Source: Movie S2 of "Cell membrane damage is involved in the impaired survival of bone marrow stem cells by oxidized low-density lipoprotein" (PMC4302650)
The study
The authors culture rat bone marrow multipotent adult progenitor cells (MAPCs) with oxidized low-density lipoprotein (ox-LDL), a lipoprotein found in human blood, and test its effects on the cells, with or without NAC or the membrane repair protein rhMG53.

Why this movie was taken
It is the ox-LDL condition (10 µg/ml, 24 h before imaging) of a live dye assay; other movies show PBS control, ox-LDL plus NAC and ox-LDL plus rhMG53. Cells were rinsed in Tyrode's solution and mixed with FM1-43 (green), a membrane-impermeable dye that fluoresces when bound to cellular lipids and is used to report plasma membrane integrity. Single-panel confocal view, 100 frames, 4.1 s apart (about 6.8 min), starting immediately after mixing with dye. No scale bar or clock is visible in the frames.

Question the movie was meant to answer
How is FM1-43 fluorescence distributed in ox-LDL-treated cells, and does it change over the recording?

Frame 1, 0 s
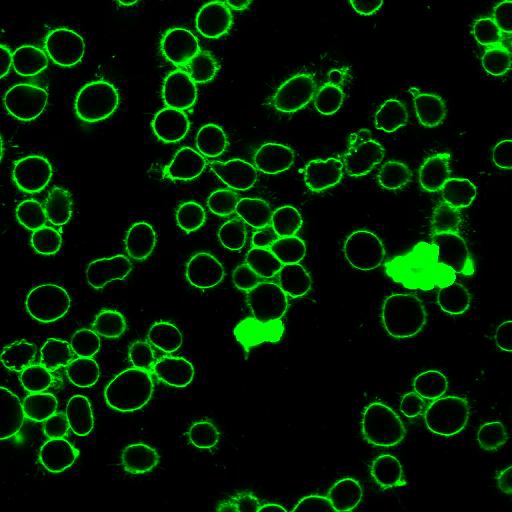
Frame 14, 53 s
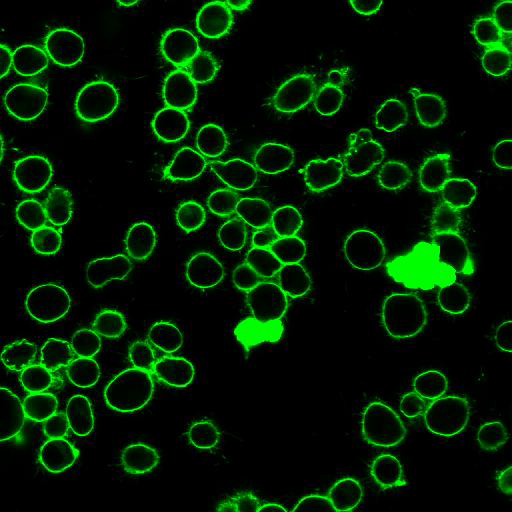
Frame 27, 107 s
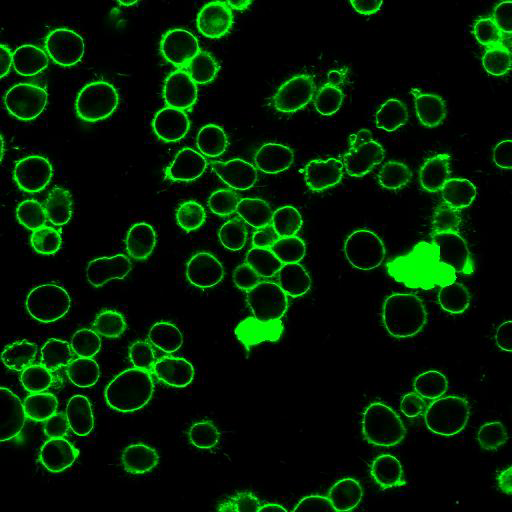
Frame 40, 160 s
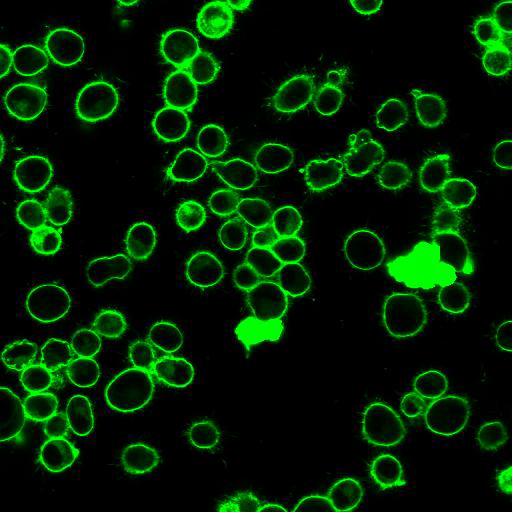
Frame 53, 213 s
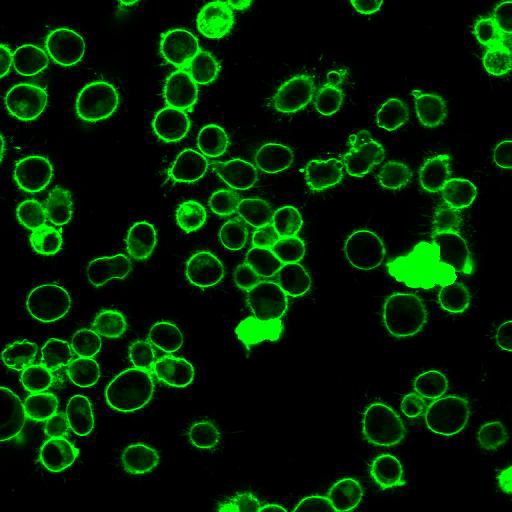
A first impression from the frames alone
Cells start loading FM1-43 at staggered times, then follow a similar course, as if membranes fail during the recording rather than arriving already leaky. Seen: after 24 h in ox-LDL nearly every cell still excludes dye at 0 s. The lowest cell of the left cluster starts hazing at about 25 s. The lone cell beside the central cluster reaches the same state (near-saturated cytoplasm, sharply dark nucleus) much later. The cell just below the upper chain stays dark-centred for roughly the first two minutes or more, shows a crescent by about 217 s and is near saturation there by about 394 s. Much of the population's loading, swelling and new blebbing falls in the last two minutes. Established: a fixed set of open defects should admit dye from the moment of mixing, with a rate that stays constant or declines. Inference: defects may open or grow cell by cell during the assay. Triggers could include the saline change, FM1-43 inserting into an oxidised bilayer, or laser-driven photo-oxidation of lipids already carrying peroxides. Ox-LDL would then sensitise membranes rather than leave them open. The lack of comparable swelling in the PBS movie argues against imaging alone but not against sensitisation plus imaging.

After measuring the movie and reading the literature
Dye uptake starts early in most cells
In one movie of stem cells treated with oxidised LDL, about two thirds of the cells (about 42 of 63) already brighten inside within 45 seconds, so much of the apparently staggered dye entry reflects different speeds, although a minority may start later and why uptake quickens in some cells is untested.

The assay asks whether oxidised LDL makes the membrane of bone marrow progenitor cells leaky to FM1-43. The first reader saw cells that look sealed at 0 s and load at staggered times, and proposed that membranes fail during recording. The decisive tests (dark end-point, varied light, delayed dye, scavenger during imaging) are absent from the files, so cause stays open.

The dark start and uneven loading are real: interiors go from a median grey level of 8.5 to 43.6. Staggering is largely a matter of speed. About 42 of 63 cells rise significantly within 45 s and none falls; in PBS 34% rise and 18% fall. In nine hand-picked cytoplasm regions, all nine rise early. Two of the named cells run almost together, at +40 by 49 and 53 s; one only looks later because its dark nucleus enters the plane. The third, described as dark for two minutes, rises by 37 s and shows a crescent by frames 19-26 once brightened. Late starters also rise more slowly in three of four level pairs, unlike equal curves shifted in time.

Some measurements go the other way. About 21 of 63 cells have no significant early rise, and only 29% of the 58 loading cells fit an onset within 20 s, though a delay is the preferred model in just 5. Early slope predicts final load weakly (rho 0.48 and 0.28). A minority may truly start late.

Acceleration is mixed: six of nine regions steepen 3-10 fold, 62% of loading cells have exponents above 1.2 and 29% below 1, and tracked regions are steeper late in only 57%. It is as common in PBS and rhMG53 and weaker with NAC, so it is not a mark of ox-LDL. One isolated cell gains a third in area, and one bleb was followed. A focus or gain event at frames 29-42, nuclear movement and defocus also bend the curves.

The paper's Fig. 4C plots an upward-curving mean for ox-LDL and NAC, without comment in the text read. LDH release at 24 h shows damage without imaging. Uneven FM1-43 filling is known in histone-injured endothelium, and light-driven permeabilisation with strong photosensitisers is known. The likeliest reading is an unequal leak present from the start in most cells, growing in some. What is new is only the per-cell breakdown of one movie per condition, and a caution about onsets read from an unbrightened display.

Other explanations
(1) Membranes fail during the assay, cell by cell, sensitised by ox-LDL (first reader). About 20%. For: about a third of cells lack an early rise; median forced t0 98 s; steepening; late swelling. Against: delay preferred in 5 of 58; the named pair starts together; LDH raised without imaging; acceleration no commoner than in PBS or rhMG53; NAC does not reduce loading (weak, as NAC was a 24 h co-treatment and may have been rinsed away).
(2) Fixed leak, with curvature from z drift, nucleus moving through the plane, swelling, dye reaching more internal membrane, or the frame 29-42 event. About 25%. For: acceleration in PBS and rhMG53 too; rims brighten 165 to 188; visible nuclear movement. Against: 3-10 fold steepening in 6 of 9 cytoplasm ROIs exceeds the 14% rim gain.
(3) Endocytosis or channel entry. About 5%. For: FM1-43 permeates some channels (PMC1779769, abstract only). Against: diffuse cytoplasmic flooding with dark nucleus, less with rhMG53.
Shares are judgement.

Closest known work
NEAREST: PMC4302650 (source; opened). Same movies and the accelerating mean. Left as new: only the per-cell breakdown (about 42 of 63 rise early; rates differ widely; acceleration not specific to ox-LDL).
PMC6933383 (passages; its figures not viewed): same group, cells and dye; NAC does not prevent dye entry, rhMG53 reduces it; passages describe population curves.
PMC12338662 (passages): uneven FM1-43 uptake in histone-treated endothelium, hot spots first, then cytoplasm with unstained nucleus. Different insult, over 60 min; closest match for single-cell behaviour.
PMC13628624 (passages): per-cell onset and duration of propidium entry in bacteria under photodynamic treatment; similar analysis, different system.
PMC2939899 (passages): strong photosensitiser plus light makes tumour cells permeable in minutes; makes the light rival plausible, does not show it for FM1-43.
PMC1779769 (not opened; abstract): FM1-43 permeates mechanosensitive channels.

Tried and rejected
First per-cell script failed on an empty ring, a second returned nothing; redone. Fixed ROIs misread moving cells (the lone cell at (189,216) fell to nuclear levels; the crescent of the cell below the chain was missed). Rim-tracked ROIs still slide onto the nucleus in the brightest cells. Cytoplasm ROIs are hand-placed, nine cells only, selected on brightness at frames 59-66. Outline areas failed for crowded cells (merged regions); only (96,101) is used. Pure-delay and pure-linear models were preferred in 5 and 6 of 58 loaders. Eight of ten searches used; no returned title or opening described per-cell FM1-43 onset after ox-LDL. Light dose, delayed dye and scavenger tests cannot be run on these files.

